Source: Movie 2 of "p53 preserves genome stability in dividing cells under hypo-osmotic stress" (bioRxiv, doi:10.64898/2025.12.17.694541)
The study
The authors keep cells for up to three days in culture medium diluted with water (Hypo, about 136 mmol/kg) or, as the control, diluted equally with PBS (Iso, about 295 mmol/kg), and examine cell growth, division and the cellular response.

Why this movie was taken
It is the Iso control, to be compared with a matching Hypo movie. The cells are RPE-1 (hTERT-immortalized, non-transformed, near-diploid human line) stably expressing the FUCCI cell cycle marker (mAG-hGeminin and mKO2-SLBP). Nuclear colour reports phase: red, G1; yellow/orange, S; green, G2. Grey is phase contrast. Cells were seeded, aiming for one per pattern, on fibronectin-coated circular micropatterns (8000 µm² each), which keep a cell and any progeny in place for tracking; the surface between patterns is blocked against attachment. One field with six pattern positions, labelled Iso. 20× objective, one image every 10 min for 72 h; the clock is printed (h:min:s). Scale bar 100 µm.

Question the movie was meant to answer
How do individual cells, and any descendants, behave with respect to cell cycle phase and division over 72 h in iso-osmotic diluted medium?

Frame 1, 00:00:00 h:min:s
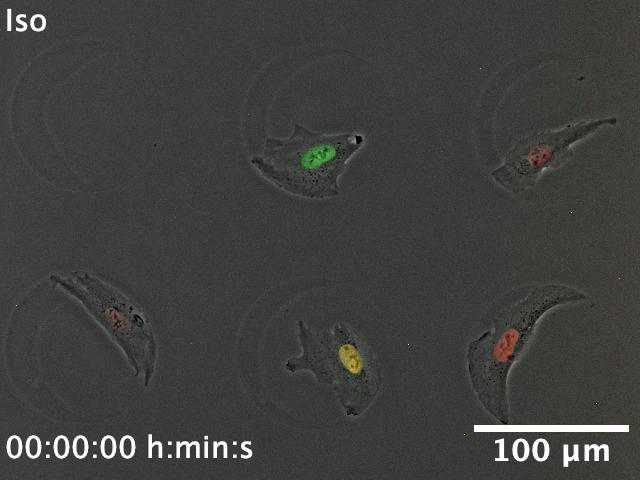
Each cell is an RPE-1 epithelial cell held on its own fibronectin disc. Integrins can grip only the disc, so the cell and any daughters should stay together as a traceable lineage. Two reporters follow the proteolysis that drives the cycle. From work on this type of sensor, mKO2-SLBP builds up through G1 and is destroyed as S phase ends, while APC/C degrades mAG-hGeminin from late mitosis through G1 and spares it from S onset. A nucleus therefore carries SLBP alone in G1, both in S and geminin alone in G2. The experiment asks how these cells cycle and divide over three days when the medium is diluted but osmolality stays near normal, the baseline for judging hypo-osmotic stress.

The population starts unsynchronised: of five occupied discs, three hold G1 cells, one an S cell (lower middle) and one a G2 cell (upper middle); the upper-left disc is empty. SLBP is weakest in the lower-left G1 cell and strongest in the lower-right one, perhaps reflecting early versus later G1, though expression may simply differ between cells. All five are interphase cells, adherent and spread, with intact nuclei whose dark, reporter-poor spots are probably nucleoli. They cover only part of each disc, several bowed along its rim with drawn-out ends, as expected of motile cells meeting a non-adhesive border.

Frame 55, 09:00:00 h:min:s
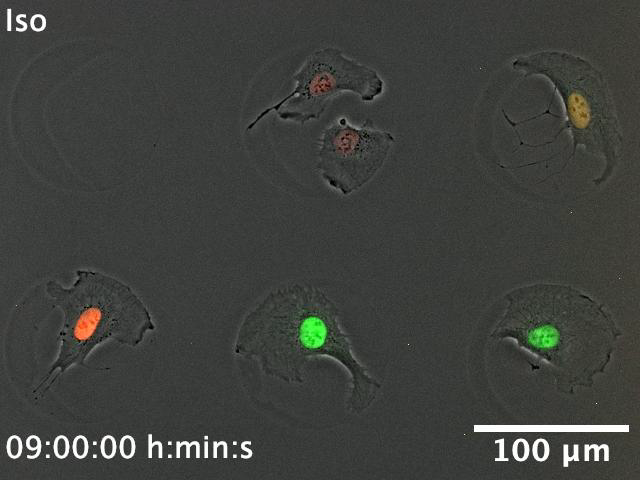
Every lineage has moved forward through the cycle, so diluted iso-osmotic medium does not stall these cells. The upper-middle G2 cell entered mitosis: it lost its spread shape and rounded up by 06:00 with geminin still high, so APC/C had not yet destroyed it. By 07:30 it had become two spreading daughters with only traces of reporter. They now carry weak SLBP alone, as expected if APC/C-Cdh1 is holding geminin down while SLBP begins to build up in early G1.

The lower-left cell's SLBP climbed for hours, and a hint of geminin now suggests G1/S. This supports reading its weak starting signal as early G1. The upper-right cell is now in S. The lower-right cell gained geminin, then lost SLBP by about 06:00, reaching G2; its S phase looks short, probably because visible geminin lags S entry. The S cell reached G2 by 03:00 and has kept gaining geminin without dividing. All cells keep migrating on their discs; the upper-right one trails thin, branched retraction fibres.

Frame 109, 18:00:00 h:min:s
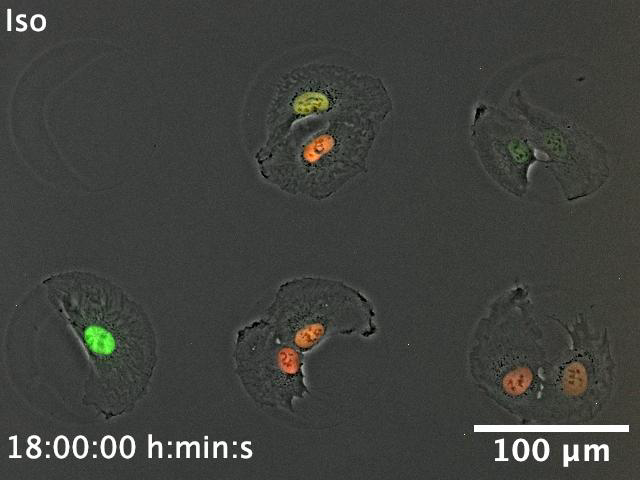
Three more mother cells divided, each into two attached daughters, so four of the five starting lineages have now completed a mitosis and iso-osmotic dilution blocks neither G2 exit nor cytokinesis. The lower-right cell had daughters by 12:00. The lower-middle cell, after a long G2 of about 9 h, let geminin spill into its cytoplasm at 12:00, probably as its nuclear envelope became permeable at mitotic entry, and was two cells by 13:30. The upper-right cell reached G2 by about 10:30, contracted into a spindle shape with geminin throughout at 16:30, and had daughters by 18:00. Newborns keep a trace of geminin, as APC/C clears it, before weak SLBP appears.

The lower-left cell gained geminin and then lost SLBP, reaching G2 by about 16:30, which supports the earlier G1/S reading. The upper-middle daughters have already re-entered the cycle, but asynchronously: one gained geminin by about 15:00 and is now in late S, while its sister is only beginning S, perhaps through differing CDK2 activity or p21 levels.

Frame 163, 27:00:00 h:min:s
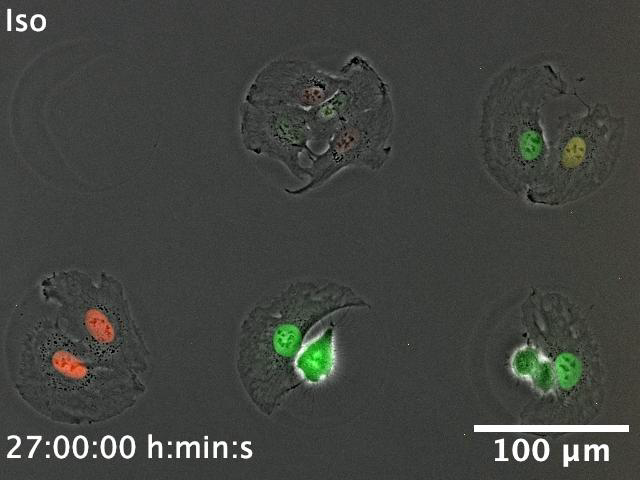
With the lower-left mother now divided, all five lineages have completed a mitosis, and some are already into a second, so diluted iso-osmotic medium sustains repeated cycling. At 19:30 that mother was finishing division, with geminin still diffuse around two daughter nuclei. By 21:00 geminin was nearly gone, and the daughters have since built up SLBP through more than 6 h of G1.

Both upper-middle sisters reached G2 and divided, one at 25:00 and the other at 26:10, about 19-20 h after their own birth. The sister that entered S first also divided first, but her lead had shrunk from nearly 3 h to about 1 h. Their four progeny therefore comprise an older pair with weak SLBP and a younger pair with only traces of geminin.

The lower-right and lower-middle daughters reached G2 by 22:30–24:00. One lower-right cell is now in cytokinesis, its two rounded halves still carrying geminin, and one lower-middle cell has retracted with geminin throughout, probably entering mitosis. Their sisters remain in G2. The upper-right pair is also staggered, one in G2 and one in late S.

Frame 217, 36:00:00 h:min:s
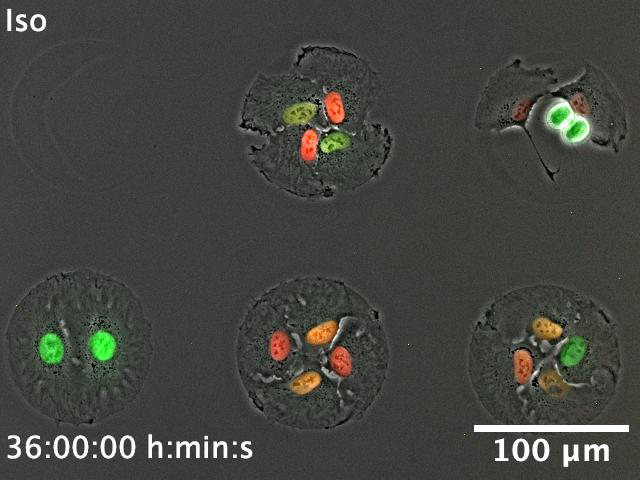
Cells in three more lineages complete a second mitosis, so four lineages now hold four granddaughters each, and generation times of roughly 15-19 h in these three lineages show steady proliferation in iso-osmotic dilution. The retracted lower-middle cell did divide, and its sister rounded up and followed; all four progeny were present by 30:00. The remaining lower-right G2 cell let geminin spread through its still-flat body at 28:30, probably as its envelope broke down, and divided at 29:00. The upper-right sisters divided about 3 h apart: two newborns already carry weak SLBP beside a rounded pair in cytokinesis, still rich in geminin.

The granddaughters also re-enter the cycle at their own pace. Two upper-middle cells are in S while two remain in G1, and one lower-right cell reached G2 about 9 h after birth while the others are in late G1 or S. One of the younger lower-right cells has a large reporter-free hollow in its nucleus, possibly from uneven nuclear reassembly, yet it is gaining geminin, so this irregularity has not blocked S entry. The lower-left sisters instead gained geminin and lost SLBP almost together, and have been in G2 since about 33:00. Cells now nearly fill the lower discs yet still enter S, so crowding is not yet arresting them.

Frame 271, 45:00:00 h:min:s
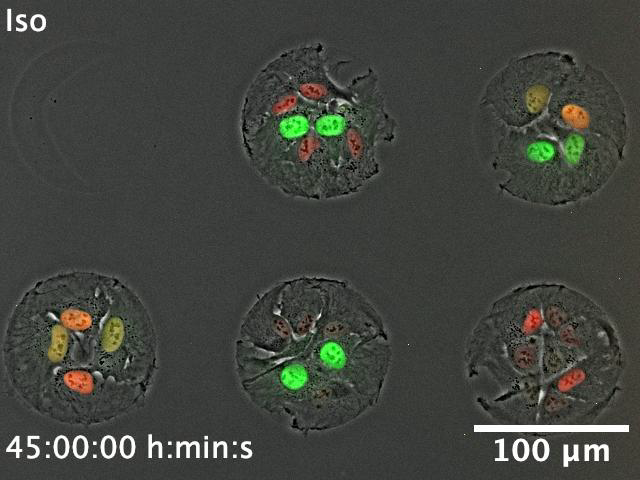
Three lineages have entered a third round of division, and the five founders have become about 28 cells, so diluted iso-osmotic medium still supports near-exponential growth. The lower-right lineage is furthest along. Its four cells were all in or close to G2 by 39:30, then divided between 40:10 and 43:50, leaving eight cells. Two of these, born at 40:10, already carry clear SLBP, while the six younger ones hold only traces of reporter. In the upper-middle and lower-middle lineages, two of four cells have divided, about 15-17 h after their own birth, and the other two remain in geminin-rich G2.

The lower-left sisters divided 30 min apart, at 36:50 and 37:20. Their four daughters built up SLBP in parallel, then began gaining geminin from about 43:30, so G1 lasted roughly 6 h. That lineage and the upper-right one, with two cells in G2 and two in S, still hold four cells each.

Each group also circles its disc as a unit, turning by half a turn to one and a half turns in these 9 h: clockwise on the upper-right and lower-middle discs, counter-clockwise on the other three. In other cells, pairs and groups on circular adhesive patterns also rotate persistently [PMC4824460]. S entry on four-cell discs argues against contact inhibition there; the eight-cell disc has yet to test it.

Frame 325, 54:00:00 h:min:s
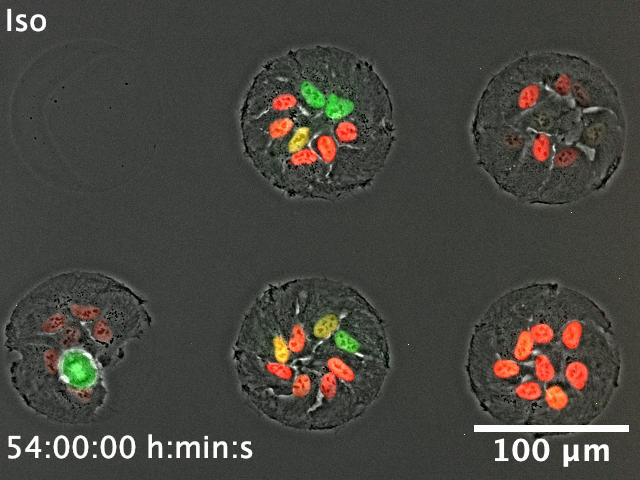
Crowding now gets its test, and the answer is mixed. The eight lower-right cells raised SLBP together and stayed in G1; the two oldest are now about 14 h from their birth, against roughly 4-10 h of G1 when these lineages were at the two-cell stage, and only one cell clearly hints at geminin. Yet the upper-middle and lower-middle discs also reached eight cells, by about 48:00, and some of their older cells passed through S into G2 by 54:00. Eight cells on a disc therefore does not by itself block S entry. The lower-right delay may reflect density combined with lineage-specific signals; in unstressed RPE-1 cells, p21 inherited from the mother lengthens G1 in some daughters [PMC5364389]. These reporters cannot tell a long G1 from quiescence.

The less crowded lineages near the end of their third round. The upper-right cells divided one after another, reaching eight by 52:40. Three lower-left cells divided after roughly 13-15 h, leaving six newborns with weak SLBP; the last mother, rich in geminin, has now rounded up, pulling back from the disc edge. The founders have become about 39 cells. All groups keep circling their discs, and the lower-right group reversed to clockwise just after its burst of divisions.

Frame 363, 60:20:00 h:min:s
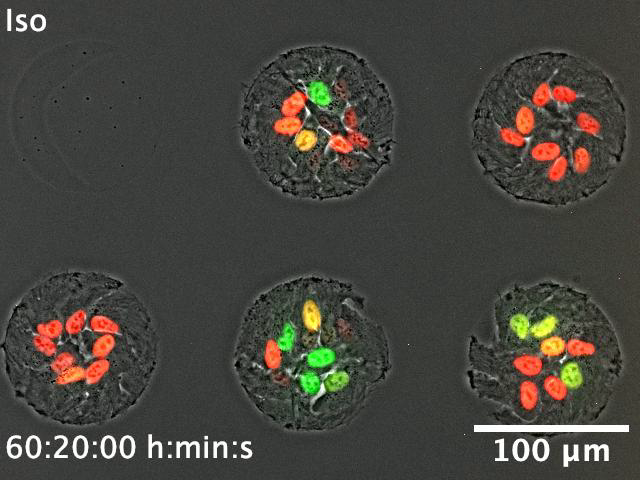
The cycle has not shut down on full discs: cells on two eight-cell discs have begun a fourth round of division. The upper-middle disc led. One G2 cell let geminin spread at about 55:20, rounded and split at 55:50; a second split at 58:00, and a third, whose geminin spread at about 58:10, split at 58:50. On the lower-middle disc one cell split at 58:10 and another at 59:20. Their newborns hold only traces of reporter or faint SLBP, making eleven and ten cells. If these five were the older cells on their discs, their generation times were about 14-18 h.

The lower-right delay was a long G1 rather than lasting quiescence in at least four cells. Geminin rose in several from about 55:00-58:00, leaving three in late S and one in earlier S, while the other four stay in G1. Local contact and inherited p21 or cyclin D levels could set this spread, but none is measured.

The rounded lower-left mother split at about 54:20. That disc and the upper-right one each hold eight cells raising SLBP through G1, with a hint of geminin in one or two cells on each. The total is about 45.

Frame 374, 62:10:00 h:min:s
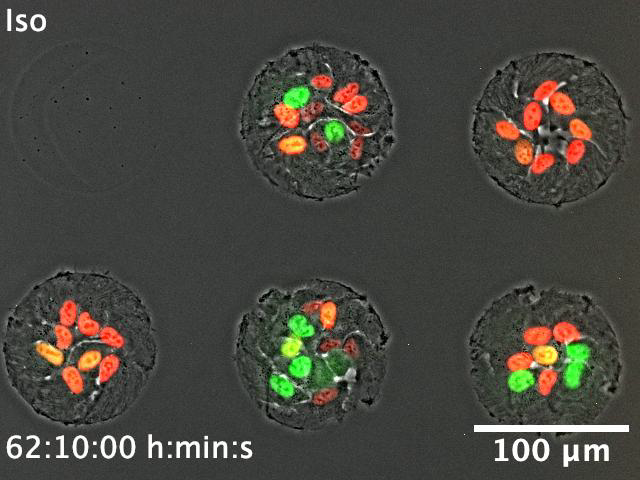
A lower-middle G2 cell goes through mitosis in under an hour. Geminin filled its enlarging body at 61:30, probably on nuclear envelope breakdown. The cell was rounded with geminin still high at 61:50, had cleaved into two halves by 62:00, and its geminin was fading in both by 62:10. A drop this close to cleavage fits APC/C activation near anaphase. That disc's four newborns are already rebuilding SLBP, and its last G1 cell is gaining geminin.

On the lower-right disc, the three late-S cells finished replication: SLBP fell away between about 60:20 and 61:40, leaving geminin alone. From other work, SLBP is degraded at S exit after cyclin A-CDK1 phosphorylation. One upper-middle cell likewise reached G2 by 62:10, while another is entering S.

Two lower-left cells now clearly carry geminin, and several upper-right cells hint at it. S entry has therefore begun on every eight-cell disc, weakening density alone as a block, although G1 remains longer and less synchronous than before.

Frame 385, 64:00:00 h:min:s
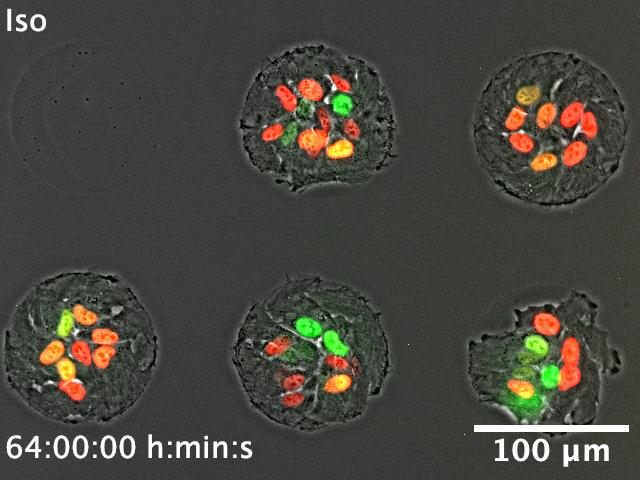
The fourth round of division has now reached a third disc. On the lower-middle disc, two neighbouring G2 cells entered mitosis together: geminin spread through both bodies by 62:50, both rounded by 63:00 and cleaved by about 63:20, and their geminin was low by 63:40, fitting APC/C activation. An upper-middle G2 cell followed nearly the same course and left two daughters with traces of geminin. One lower-right cell rounded by 63:20, only about 2 h after losing SLBP, so its long G1 was not followed by a G2 delay. A second now has diffuse geminin, and that disc's sheet has pulled back from part of its rim, probably through mitotic retraction.

The upper-right cells keep circling clockwise as a group, about a quarter turn in under 2 h. Persistent rotation is known for other cell groups on circular adhesive patterns, where polarised cells align their migration [PMC4824460]. Two of these cells are gaining geminin as they circulate, as are more lower-left cells, where one is now in late S, so S entry proceeds despite crowding.

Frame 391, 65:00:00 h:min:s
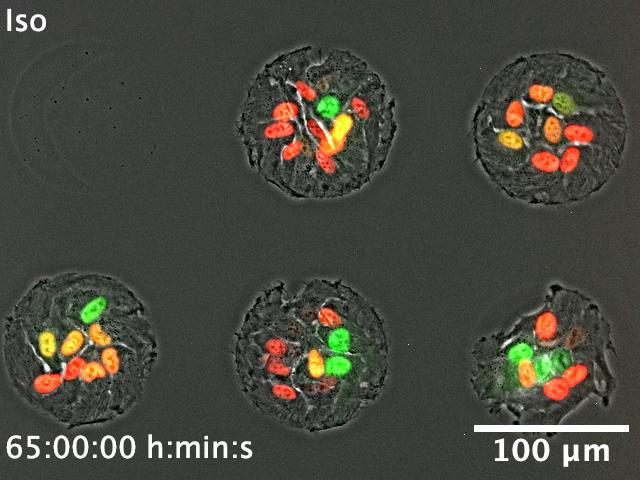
Mitotic entry continues on the lower-right disc. The cell with diffuse geminin rounded at 64:10 and lost most of its signal between about 64:30 and 64:50, again fitting APC/C activation. A neighbouring G2 cell followed, its geminin spreading through the body by 64:40 as it began to contract. Another cell there lost its last SLBP and reached G2, as did the leading lower-left cell, that disc's first this round. Newborns on the upper-middle disc swap residual geminin for faint SLBP, marking early G1.

Rotation is not unique to the upper-right disc, whose outer cells advance about 60° clockwise around a central cell. Lower-middle and lower-left cells also circulate clockwise, while upper-middle cells go counter-clockwise, so direction probably arises within each group rather than from medium flow. The upper-middle cells also refilled a gap at their rim within about 30 min. The lower-right sheet remains contracted and poorly coordinated, perhaps because rounding cells loosen their adhesions.

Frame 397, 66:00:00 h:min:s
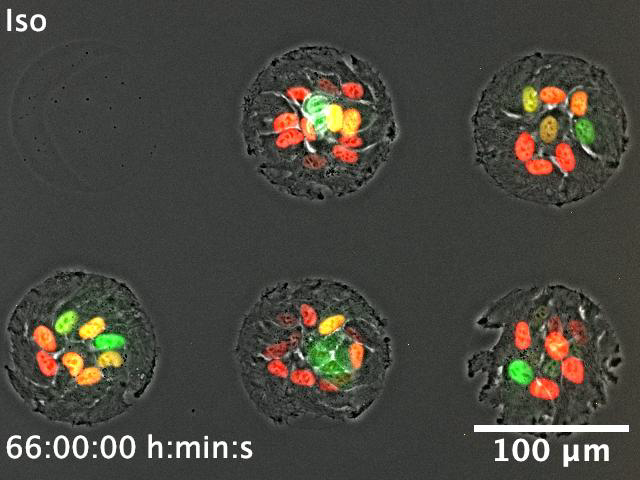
Three more cells enter mitosis, and again two are neighbours acting together. In the lower-middle pair, geminin was still nuclear at 65:10 but filled both bodies by 65:20, probably on envelope breakdown. Both cells then rounded, and from 65:40 bright clefts divide the pair into smaller bodies, consistent with cytokinesis; their signal was falling by 66:00, fitting APC/C activity. An upper-middle G2 cell started later, with geminin spreading at 65:40, and by 66:00 it appears to be separating into two halves. Whether shared birth timing or local contact couples neighbours is unclear.

The lower-right cells finish division: geminin has faded to traces in small newborn nuclei, and the sheet has respread over most of its disc with ragged lamellae, supporting mitotic retraction as the cause of its earlier contraction. One G2 cell remains there.

The upper-right cells circle about 55-65° further clockwise, and their leading S cell has lost nearly all SLBP, becoming that disc's first to reach G2 this round. The lower-left cells also keep rotating as several gain geminin, so collective migration and S-phase progression continue together.

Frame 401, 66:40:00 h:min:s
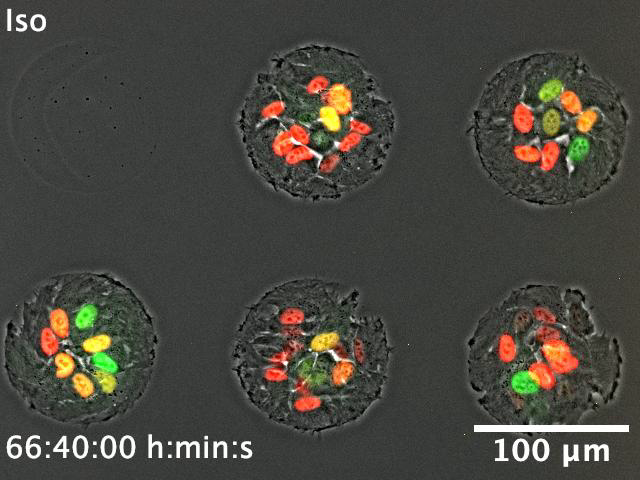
The cells that entered mitosis in the last hour are now exiting it. In the upper-middle cell, geminin dropped sharply between 66:00 and 66:10, as expected when APC/C drives mitotic exit. Its two halves moved apart into daughters, and by 66:40 one has a compact nucleus with only a trace of geminin. From first geminin spread to separated daughters took roughly 40-60 min. The lower-middle pair lost signal more gradually, leaving a dim haze in which individual daughters cannot yet be counted.

S phase is also ending elsewhere: a second lower-left cell has lost nearly all SLBP and reached G2, while the central upper-right cell and one of its circling neighbours shift from SLBP toward geminin. The upper-right cells turn about 30-35° more, holding their earlier speed, but the lower-middle cells show no clear shared rotation, possibly because dividing neighbours disrupt it.

Lower-right newborns have respread over most of the disc and begin to show faint SLBP, marking early G1, while their one G2 cell remains undivided.

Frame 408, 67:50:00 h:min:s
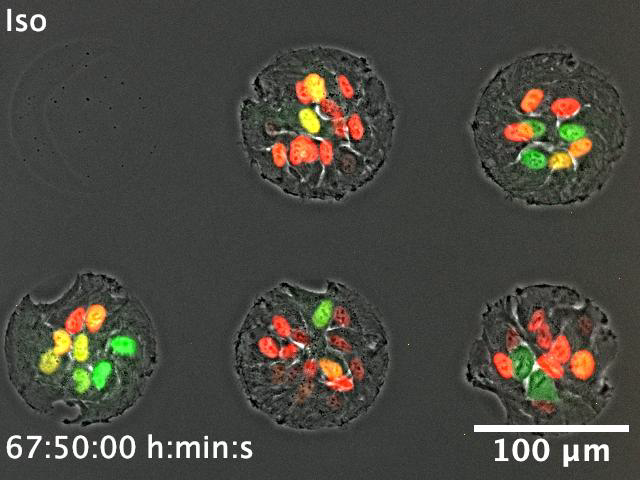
The last lower-right G2 cell finally divides, passing quickly through mitosis. Its geminin, compact and nuclear at 67:00, spread through an enlarging body by 67:30, probably as the envelope broke down. By 67:50 dimmer geminin lies in two separating halves, fitting APC/C activation and cytokinesis. A neighbour now shows geminin with strong SLBP, so S entry continues there. Three other cells on that disc, all born before 44:00, still carry SLBP alone after at least 24 h, long enough to suggest quiescence rather than a slow G1.

The earlier lower-middle haze has given way to small, faint nuclei, as expected of newborns entering G1. That disc's last third-round cell has lost most of its SLBP and is close to G2. A second cell there is in S; it must be a daughter of a fourth-round division, so even a disc of about 15 cells lets a newborn re-enter the cycle. Upper-middle newborns now show faint SLBP.

The upper-right cells turned clockwise by roughly 80-90° more, and the central cell and one neighbour completed S, giving three G2 cells. Most lower-left cells now carry geminin, and a third is nearing G2.

The lower-left sheet opened a growing gap at its rim from about 67:20 with no cell rounding there, so mitosis is not the only cause of retraction; rearward pull from migrating cells is plausible.

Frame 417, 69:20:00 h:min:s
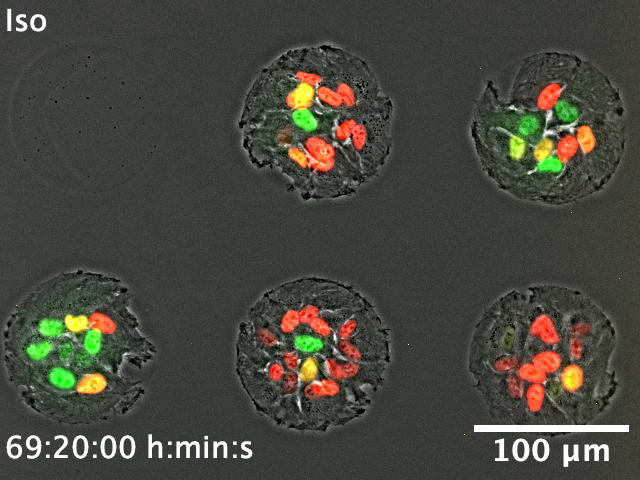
The lower-left lineage begins its fourth round of division, leaving only the upper-right disc yet to do so. Geminin filled one G2 cell by 68:20, probably on envelope breakdown; the cell was rounded and bright-edged at 68:40-68:50, then lost most signal by 69:00, fitting APC/C activation. By 69:20 the remaining haze has drawn into two faint spots near the disc centre, probably its daughters' nuclei. Two more neighbours finish S, giving four other G2 cells there.

The last lower-right mother's daughters now hold traces of geminin, while that disc's S cell gains more. One upper-middle cell lost SLBP, reaching G2, as another enters S. The lower-middle disc's last third-round cell also reached G2 by about 68:10, while newborns there strengthen SLBP through G1.

Upper-right and lower-left cells keep circling clockwise, by roughly a quarter turn, even during the lower-left mitosis. Rim gaps close within about an hour and open elsewhere, including on the upper-right disc, where no cell is rounding. That favours migration-driven pulling, with crawling neighbours refilling exposed fibronectin.

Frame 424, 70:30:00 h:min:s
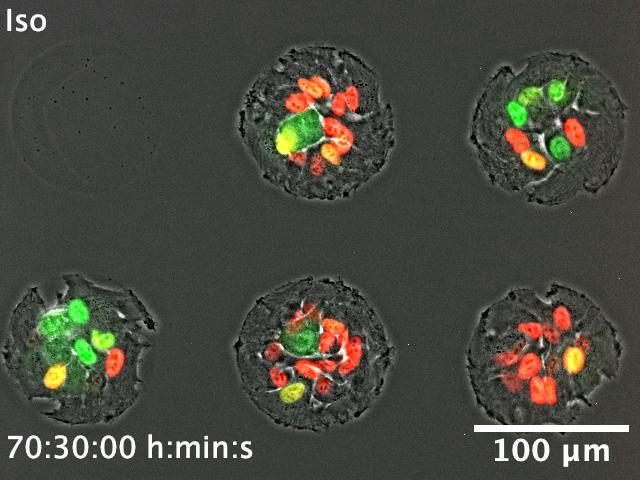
The upper-right lineage begins its fourth round of division, so all five lineages have now reached it. Geminin filled one cell there by 69:30; the cell was rounded with a bright edge at 69:40, showed two halves at 69:50 and was dim by 70:00, fitting envelope breakdown, cytokinesis and APC/C activation. Its neighbours circle about a third of a turn clockwise around it, so mitotic rounding does not stall this rotation. Two of them have lost most SLBP as S phase ends.

On the lower-left disc, two G2 neighbours follow each other into mitosis, with geminin spreading at about 70:00 and 70:20. The first showed a band across its middle at 70:10, perhaps its chromosomes, and had split into two dim bodies by 70:20-70:30. Two clear G2 cells remain beside a third approaching G2. Upper-middle and lower-middle G2 cells held geminin in the nucleus until 70:20, then filled enlarged bodies with it by 70:30, so mitotic entry occurs within one imaging interval.

Lower-right newborns replace residual geminin with faint SLBP in G1, while the S cell there changes little.

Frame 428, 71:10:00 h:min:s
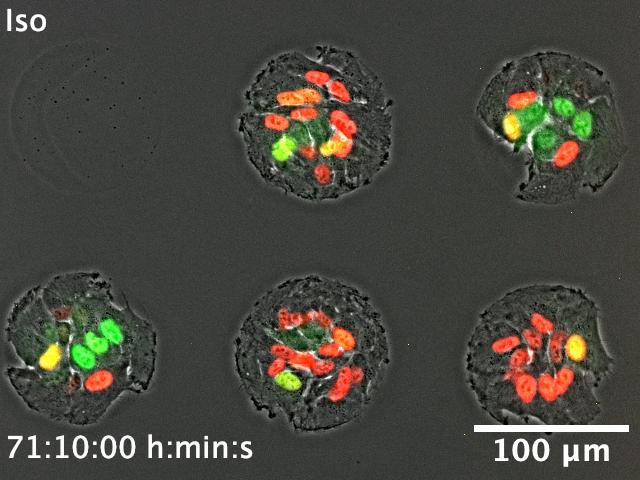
Three cells leave mitosis almost together, and their geminin disappears as APC/C activation would predict. The second lower-left neighbour, about 20 min behind the first, splits into two bright-edged halves at 70:40, and both pairs are dim by 71:00. The upper-middle cell drops from strong signal at 70:50 to a haze by 71:10. The lower-middle cell, round until 70:50, shows two dim halves at 71:00, about 30 min after its geminin spread, consistent with cytokinesis. With it, all eight third-round cells on that disc have divided again. Faint SLBP in two separated lower-left nuclei probably marks daughters of that disc's earlier division.

The pool feeding mitosis refills: a third lower-left cell lost SLBP to reach G2, and an upper-middle S cell nearly has. Two neighbouring upper-right G2 cells hold geminin in their nuclei at 71:00 but have it spread by 71:10, suggesting shared mitotic entry. A rim gap beside them opened by 71:00, so migration pull and early mitotic contraction could both contribute.

Upper-right and lower-left cells keep circling clockwise, the former by about 50–70°. Lower-right newborns strengthen SLBP in G1.

